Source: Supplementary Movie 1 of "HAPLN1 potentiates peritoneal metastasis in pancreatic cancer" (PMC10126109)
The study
The authors work on pancreatic ductal adenocarcinoma. They overexpress HAPLN1, an extracellular matrix protein that crosslinks hyaluronan to proteoglycans, in a mouse pancreatic tumour cell line (KPC, from Kras G12D; Trp53 R172H; Elas-CreER mice) and test what it does to tumour cell behaviour in culture and in mice.

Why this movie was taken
It is the control half of a cell motility comparison; Supplementary Movie 2 is the same assay with KPC-HAPLN1 cells. KPC cells, which have very low HAPLN1 expression in normal culture (control cells in the study carry an empty vector), were grown to confluence, serum-starved, scratched with a small pipette tip and filmed immediately at 37 °C and 5% CO2. Single panel, labelled "KPC"; no fluorescent marker is mentioned, and the image appears to be transmitted light. The cell-free strip is the scratch. One picture every 30 min; the movie legend says 16 h, the methods 15 h. No clock or scale bar is visible in the frames shown.

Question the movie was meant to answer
How do KPC cells at the scratch edges behave over time, and how much does the gap change?

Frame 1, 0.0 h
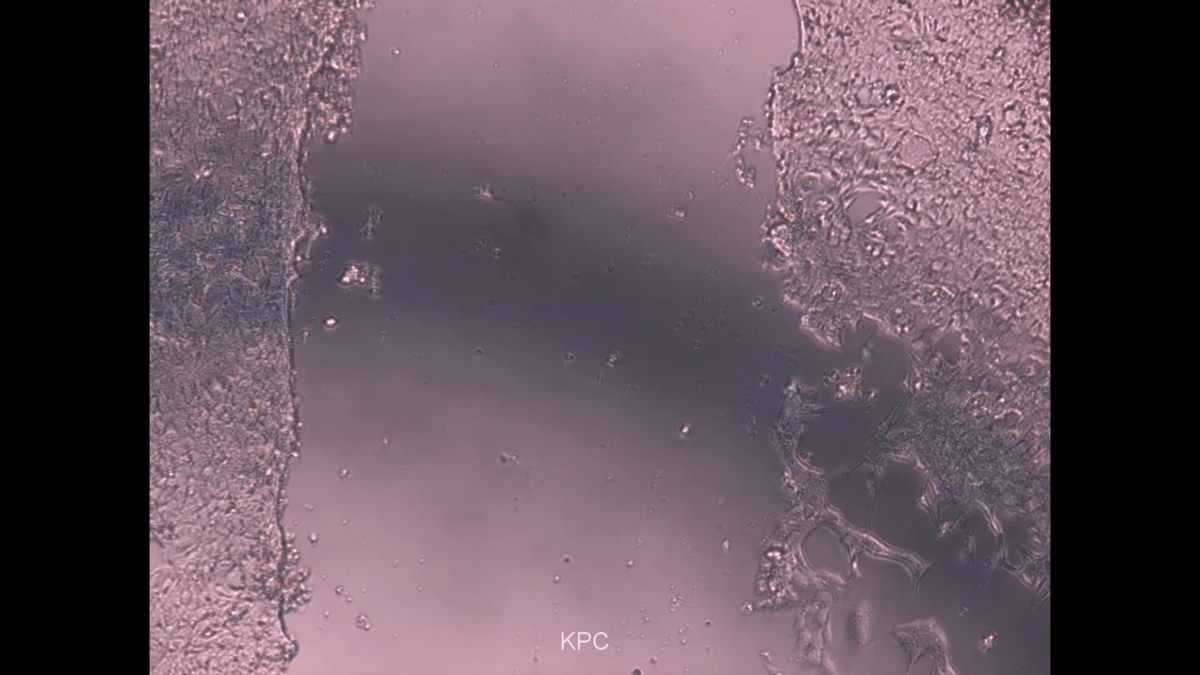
These KPC cells, pancreatic carcinoma cells carrying mutant Kras and p53, have just been scraped apart into two sheets facing a bare strip of dish. In other scratched monolayers, losing neighbours frees cells to polarise toward the space: Rac- and Arp2/3-driven actin pushes out lamellipodia, new adhesions grip the substrate, myosin pulls the body forward, and cell-cell junctions decide whether followers are dragged along or leaders break away. Serum starvation should restrain division, so closure would mainly report spreading and migration, though it also removes growth-factor cues for movement. With little HAPLN1 to crosslink hyaluronan to proteoglycans, these cells set the baseline motility against which HAPLN1 overexpression is judged.

At this moment the margins record mechanical injury rather than migration. One sheet ends in a nearly straight, sharply cut border with clumps of rounded cells, probably scraped up, and no obvious broad lamellipodia reach into the gap. The opposite sheet is ragged: in its lower part, cells remain joined as thin, stretched cords around open holes, either torn by the tip or incompletely confluent beforehand. Those cells are bordered by free space on several sides, so their movement may differ from that at the straight edge. Small rounded cells and fragments lie scattered in the gap.

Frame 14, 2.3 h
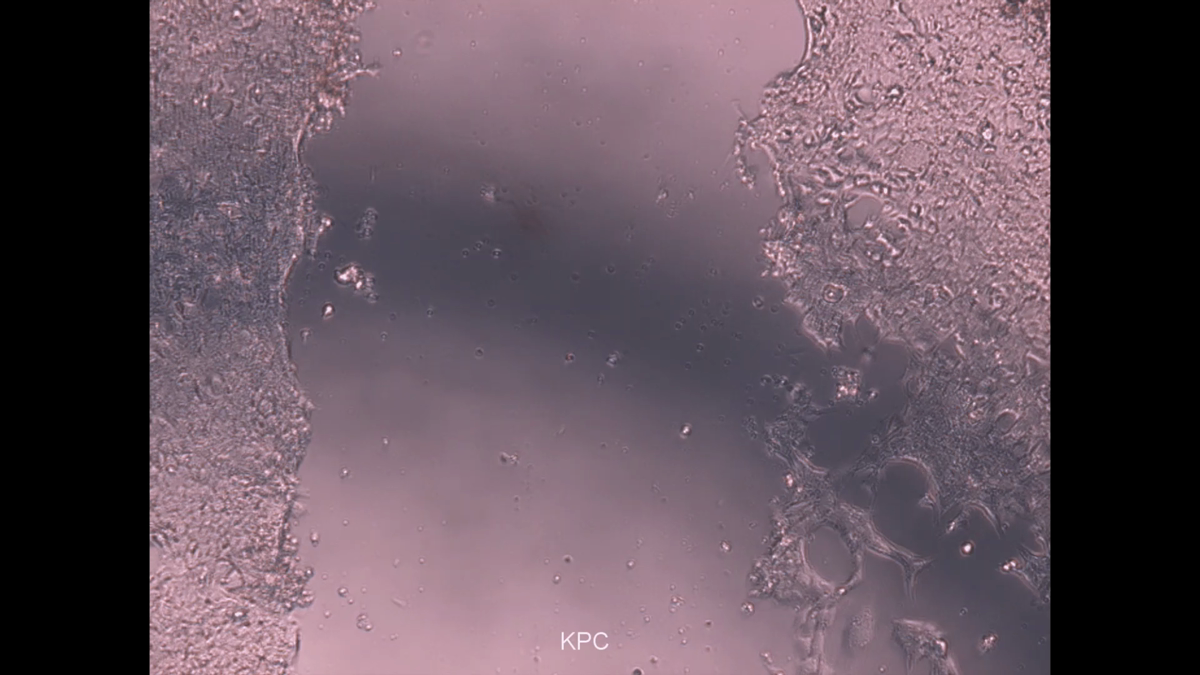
The KPC cells are going from injured edge to active margin, but the sheets have hardly begun to close the gap. The formerly straight border has become scalloped: in its lower half, cells have pushed a short way past the original cut, while the stretch above has barely moved. This probably reflects local lamellipodial spreading and new adhesion, with neighbours still attached, since no stream of single cells leaves the sheet. On the opposite side, the margin has spread to meet a clump that lay just off the edge, while the smooth concave stretch above it has already drawn back slightly, so tension is pulling there from the start.

The stretched cords are being remodelled. The outer island has flattened and spread. A thin strand crossing one hole is still attached at both ends but shorter, because the cord it is anchored to has widened toward it; the hole stays open with a rounder outline, as expected if actomyosin tension acts between a few adhesions. Near the lower corner another strand has parted, leaving two bright bodies at one stump, and an elongated cell in the open space has rounded up. These cells may have lost adhesion, be dying or be in mitosis. Most of the scattered cells in the gap stay put and rounded, so they contribute little to closure.

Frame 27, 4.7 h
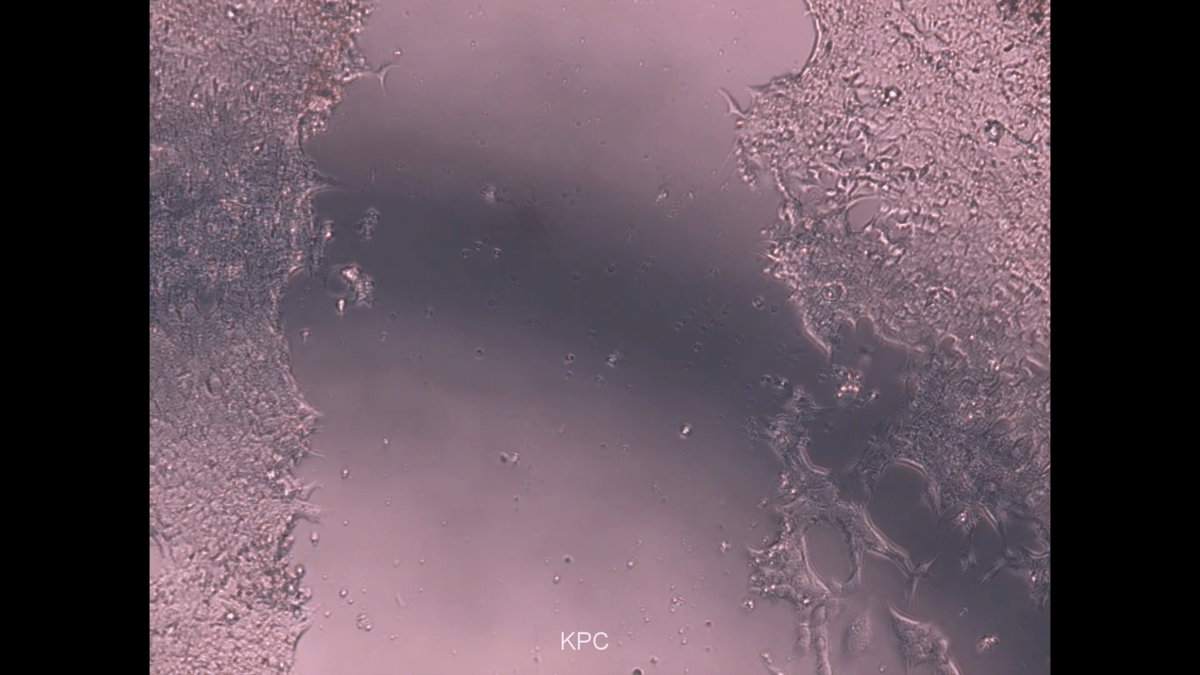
The edge cells are now polarising individually, but this has yet to become sheet advance: the gap has narrowed by only about 3%. Along the straighter margin, cells have extended narrow, pointed processes into the space, several in the lower half and one higher up. On the opposite bulge, one cell first sends out a thin spike, which then widens into a forked, fan-like tip. Its base stays joined to the sheet, so it looks like a leader cell probing with actin-driven protrusions that have not yet pulled followers along. The smooth, concave border above it has drawn back further, perhaps because contractile tension there exceeds protrusion.

Among the cords, the outer island's hole has narrowed and elongated as the bordering cells spread and shift. Near the lower corner, the single rounded cell in the open space became two bright lobes stacked in the same place, then flattened into thin, elongated forms. Rounding, pairing and respreading in one spot favours cell division, although separate daughters are not resolved; simple detachment is unlikely. The clump beside the straighter margin has spread a thin, disc-like skirt, so some displaced cells remain able to adhere.

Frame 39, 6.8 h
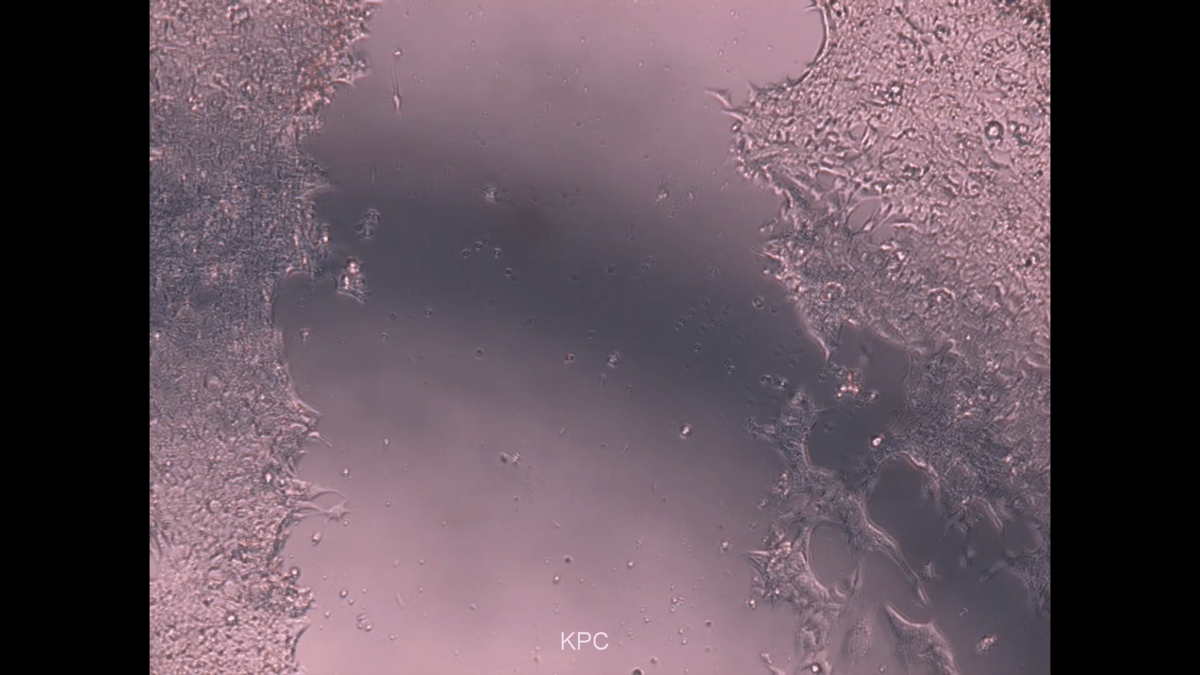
Most edge cells are still probing while tethered to their neighbours, but one has now broken away. On the straighter margin's upper stretch, a cell with a forked tip, still joined to the sheet at the start of this interval, let go and became a thin spindle with a long tail, lying roughly parallel to the edge. It probably broke or disassembled its cell-cell junctions as its own traction exceeded their hold. Its body has moved along the margin rather than across the wound, so leaving the sheet does not by itself direct a cell into the space.

Lower on that margin, processes have lengthened and one ends in a broader tip, consistent with actin-driven extension gaining adhesion, but few cell bodies follow. The smooth border near the displaced clump has retreated slightly, as has the opposite upper concavity, probably because contractile tension outweighs protrusion there. The clump has lost its disc-like skirt and drawn in a lone bright cell beside it, while thin cytoplasm now reaches across the space between it and the sheet.

Among the cords, the thin strand crossing the hole is gone and flat cells have filled the corner behind it, joining the cord to the inner wall by a solid bridge. A bright, round cell appears late beside this bridge; mitosis or detachment could explain it. Overall, the gap has barely narrowed.

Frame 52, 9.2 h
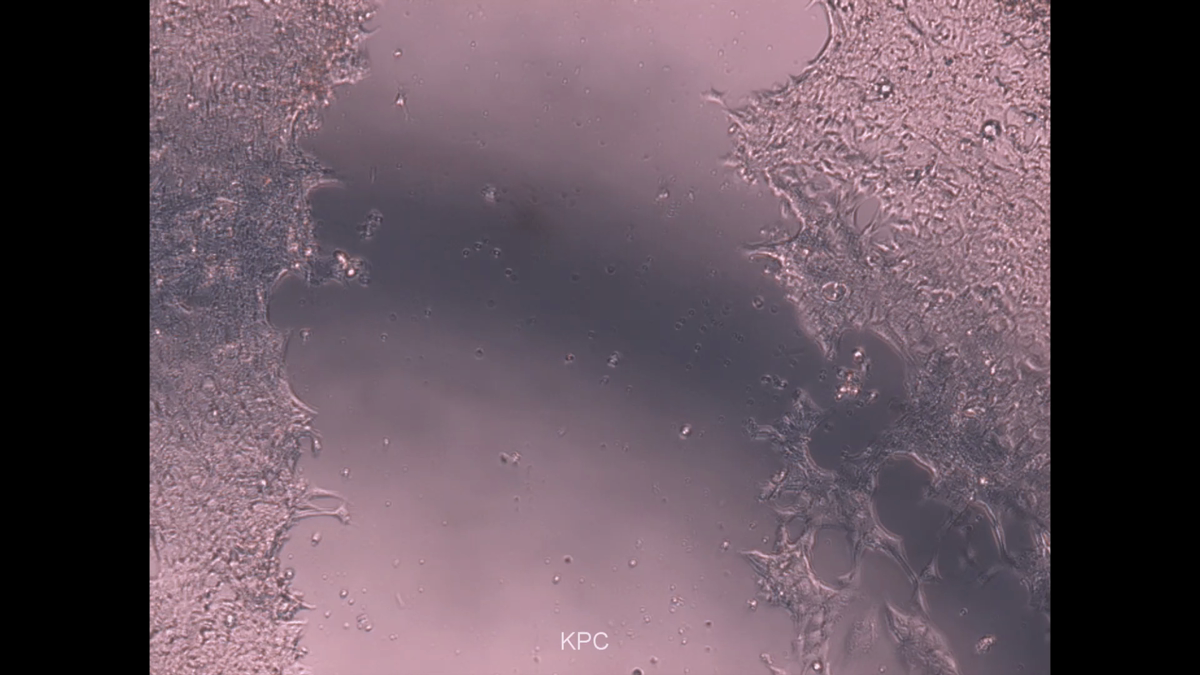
The KPC margins are now shaped more by contraction and cell turnover than by advance. Smooth concave arcs have deepened along the straighter margin, and another has formed around the bay beside the cords, probably where actomyosin tension spans a few adhered points; in MDCK sheets, concave edges favour contractile actin bundles and convex ones lamellipodia (PMC12527913). From one such point on the opposite margin, a cell has extended a long, thin process, but its neighbours have not followed. The displaced clump is being recovered: flat cells now fill the space between it and the straighter margin, so it is joined to the sheet again.

The bright, round cell beside the cord became a bright, elongated, possibly paired form in the next picture and had flattened into the cord by the one after, about 1.5 h in all. That favours mitosis over the detachment considered earlier, although two daughters are not clearly resolved; serum starvation may not have stopped division entirely. Within the bay, a strand-like cell gave way to a bright, rounded cell that has not respread, so its fate is open.

The escaped cell crept a little farther along the margin on its long tail, then withdrew the tail and became compact. Breaking away therefore gave it no sustained migration, and the gap remains almost as wide.

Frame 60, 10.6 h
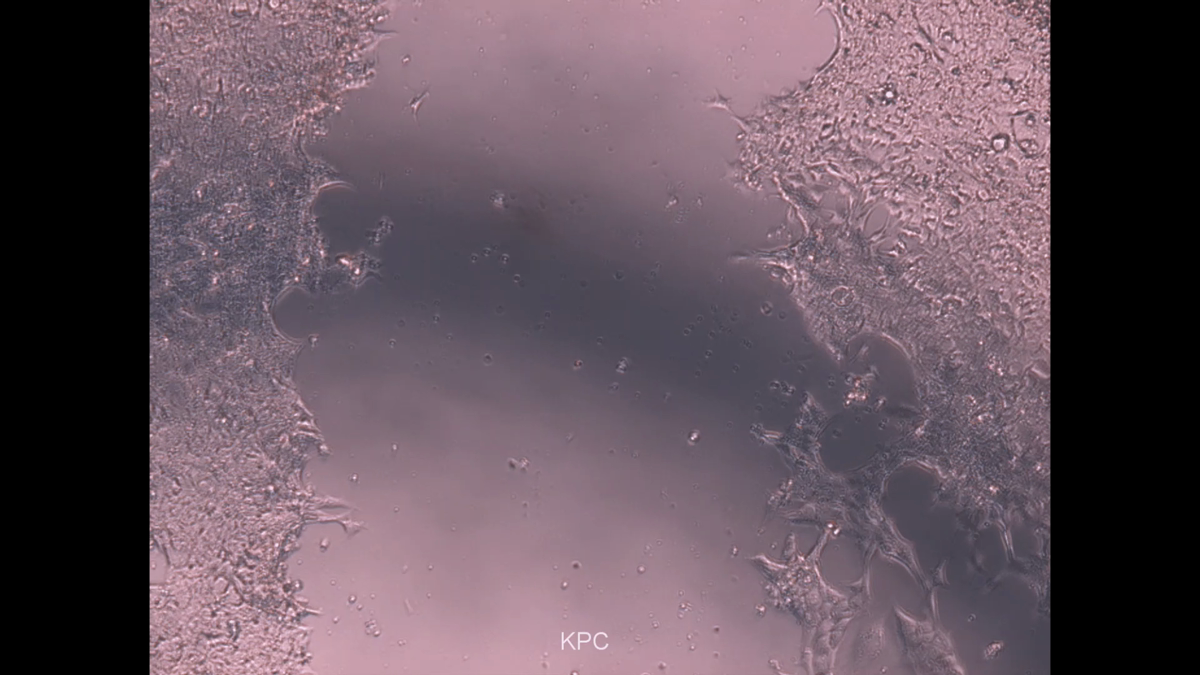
The KPC edge cells keep probing and repairing locally, but this still adds up to almost no closure. On the opposite margin, the long process has lengthened further and thickened at its base, as though a neighbour is joining it. Its tip now carries a flat, pale body that reaches ahead of the dense strands, probably the spread front of the leader or a cell starting to leave. The escaped cell has re-extended processes and shifted slightly farther from its sheet, so its compaction was a pause; it appears motile but weakly persistent.

In the bay beside the cords, the rounded cell seen earlier is gone. A small, triangular cell tethered to the rim by thin strands now occupies that place, then becomes a slender form nearer the rim. This suggests respreading and re-adhesion, though it could be another cell. A thin, flat protrusion, probably a lamella, also enters the opening below from its inner wall.

The lower part of the outer island has flattened, but its upper edge has opened into a notch, leaving one stretched cell to link it to the cord. Two bright bodies appear late, side by side at the top of that cell; a pair of this kind would fit division, though detachment is possible.

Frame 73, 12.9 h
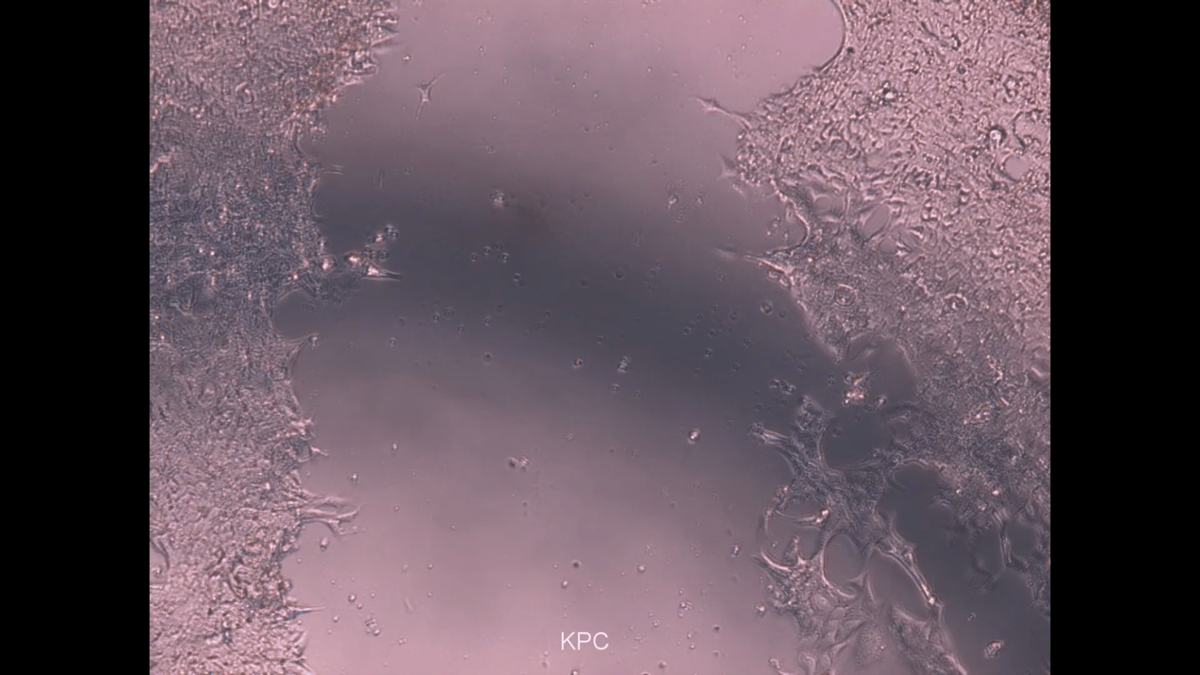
The KPC cells are now filling and bridging the small local openings while the main gap stays nearly as wide. On the straighter margin, the smooth arc above the displaced clump has given way to an irregular edge with short protrusions, so protrusion there probably now outweighs contractile tension. The clump has sent a pointed process into the gap, showing that some of its cells are still adherent and motile.

On the opposite margin, the flat body at the leader's tip has moved farther into the gap, and a narrow clear space now parts it from the strands behind. It is probably a second cell leaving the sheet, though a tether too thin to see could remain. On the bulge above, another flat, fan-shaped cell is stretching out from the edge. No multicellular stream follows either.

Beside the cords, flat cells from the inner wall keep spreading into the openings, blurring their rims. A thin strand now spans the mouth of the notch in the outer island's upper edge, probably a stretched cell holding tension between distant adhesions. The paired bright bodies there have respread; next to them another cell rounded and then showed two joined lobes, which again favours division. A cell on the lower cord also rounded briefly before elongating.

The escaped cell has become multipolar and has turned back along its path while edging away from its sheet, matching its weak persistence.

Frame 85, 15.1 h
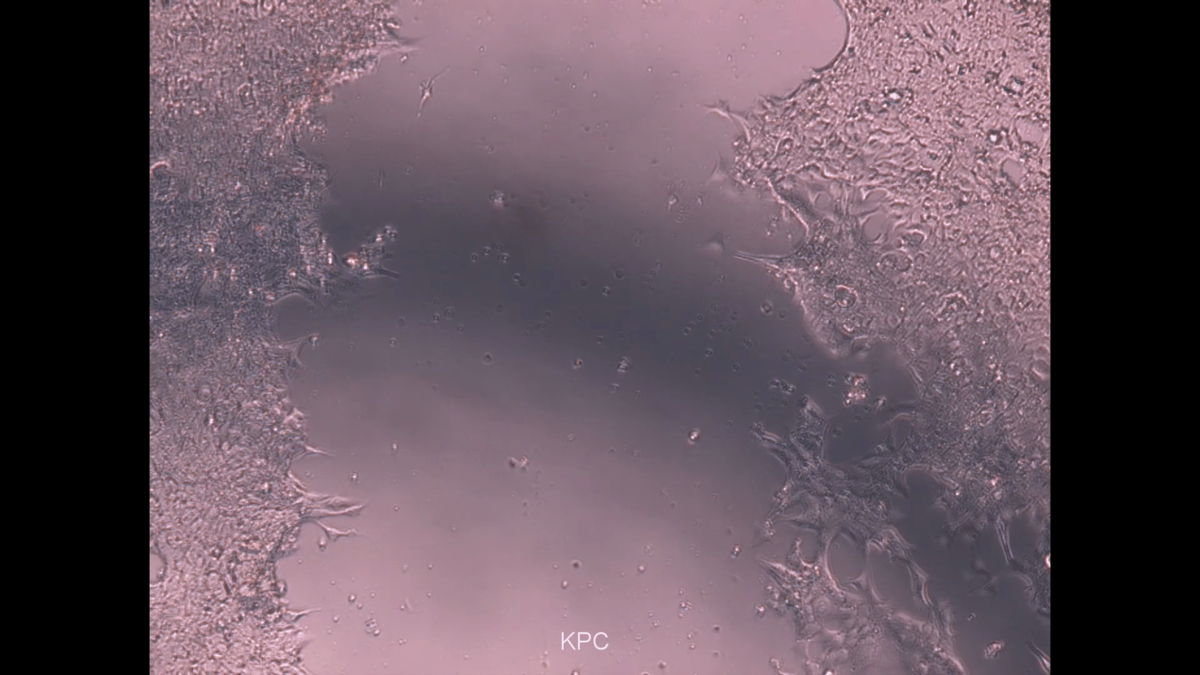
The KPC cells are still spending most of their motility on local repair rather than closing the wound, and by about 15 h the two sheets remain almost as far apart. Among the cords, flattened cells have spread into the opening beside the outer island, and the strand that edged it is less distinct. The larger opening above is narrowing as a thin sheet of cytoplasm, probably a lamella, creeps in from its inner wall. Short spans bordered by adherent cells on several sides may be easier to fill because protrusions soon meet another cell.

The strand along the lower cord drew up into two bright, bunched pieces and nearly parted between them, then was continuous again but thinner, suggesting contraction against the anchors followed by re-adhesion.

On the straighter margin, the lower leaders have gained more pointed processes, but their cell bodies barely follow. On the opposite side, the flat cell ahead of the leader's strands has moved a little farther into the gap and become fan-shaped, while the strands stretch out behind it without a stream of followers. The fan-shaped cell on the bulge above is now joined to its sheet only at its rear. The first escaped cell is again mostly a spindle and has not crossed. Single flat cells can thus edge outward steadily but slowly, and this baseline population still shows no collective migration.

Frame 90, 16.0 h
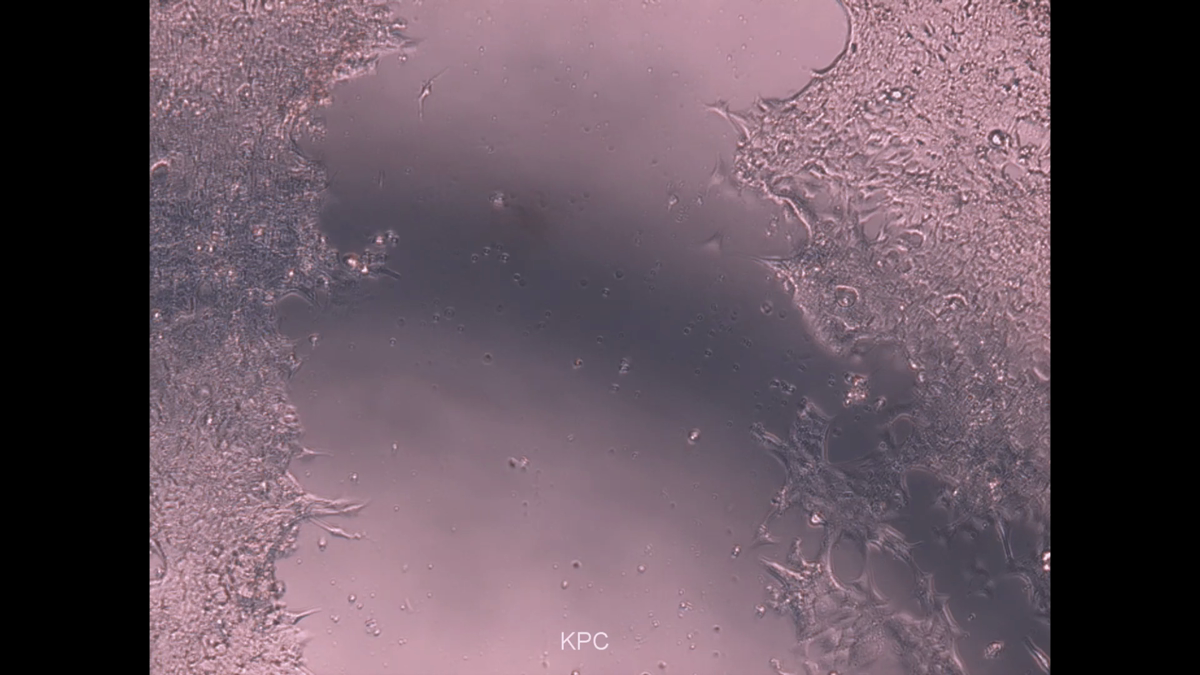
The KPC cells are losing some of their recent local gains, and at 16 h the main gap is still only about 2-3% narrower than at the start. Beside the outer island, the flat cells that had covered the small opening have pulled back: bare dish shows again, a thin strand borders it, and a bright, rounded cell sits at its upper rim. That cell probably withdrew its spread cytoplasm, either rounding for mitosis or losing adhesion; its outcome is not visible. The repair described in the last note was therefore temporary.

On the opposite margin, the leader's strands have shrunk back to a faint thread, probably because their tip adhesions failed. The fan-shaped cell ahead of them stayed where it was in the gap and did not recoil, so it now looks free of the sheet. The flat cell on the bulge above also stands almost clear of its neighbours. The straighter margin's leaders keep their pointed processes without bringing cell bodies forward, and the first escaped cell barely moves.

This baseline population is thus not immobile: its cells extend, contract and respread repeatedly and a few leave the sheet, but protrusion and retraction largely cancel out along the margins. One field cannot show whether serum starvation, low HAPLN1 or both limit persistence.

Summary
KPC cells at a scratch edge polarise and protrude, but most stay held in the sheet and retraction undoes much of what they gain. At 0 h the margins show only mechanical injury: one straight cut, and an opposite ragged edge with stretched cords. By 2.3–4.7 h edge cells spread locally and extend narrow or forked processes, probably actin-driven, while the opposite upper arc already draws back. Between 4.7 and 6.8 h one cell breaks free; it moves along the margin, then turns back, changing shape repeatedly. By 9.2 h smooth concave arcs mark stretches where contractile tension probably exceeds protrusion, and the displaced clump has been rejoined to the sheet. From 9.2 h a flat, fan-shaped cell moves out ahead of the opposite leader's strands; a narrow clear space parts them by 12.9 h, and by 16 h the strands have withdrawn and it looks free. Cells also fill small openings among the cords, where a solid bridge formed by 6.8 h, but one covered opening reappears at 16 h. Motility is active throughout but never becomes collective.

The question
KPC edge cells protrude, stretch and occasionally detach, but the sheets do not close the wound. The mean gap narrows by about 3% by 4.7 h and is still only 2–3% narrower at 16.0 h. This small figure hides opposite movements: the opposite upper arc draws back by about 7% of the gap width, most of it in the first half, while the bulge below advances by about 3%. The straighter margin's lower stretch gains a few per cent by about 8 h and then loses part of it. In the companion KPC-HAPLN1 movie, the same area measure shows about 31% of the open space covered, so the method can detect closure. That comparison is one field each, with different scratch geometry. The answer for this field is clear; the answer for the population is partial, since there is no scale and the ragged edge complicates area. The field shifts slightly at 10.6 h. The file holds only 22 distinct pictures, about 0.7 h apart on these times, which does not match one every 30 min over 16 h, so rates are approximate.

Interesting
1. The opposite upper margin recedes as a smooth arc from 0 to 16 h. Contractile tension may overcome weak substrate adhesion. The retreat is clear; the mechanism is a guess. Imaging actin, phospho-myosin and paxillin, then inhibiting myosin or coating the dish with fibronectin, would test it.

2. Two leaving cells behave differently. The first (free by 6.8 h) turns and reshapes, with little net travel. The second, flat and fan-shaped, moves steadily outward: its front covers about a tenth of the gap from 9.2 to 16.0 h. Detachment alone may not set persistence; a broad, stable front may matter. A hidden tether on the second cannot be excluded before 16 h. Tracking many sparse KPC cells with and without serum, hyaluronidase or HAPLN1 would separate loss of contacts from missing matrix or growth-factor cues.

3. Several cord cells round and reflatten within one to three pictures. Some pass through a two-lobed or paired form: near the lower corner just after 2.3 h, beside the bridge at about 7.6 h, and by the outer island at 12.9 h. Division despite starvation is plausible, but daughters were not resolved. A histone reporter with a death dye would settle this, and blocking proliferation would show whether division helps fill the cord openings.

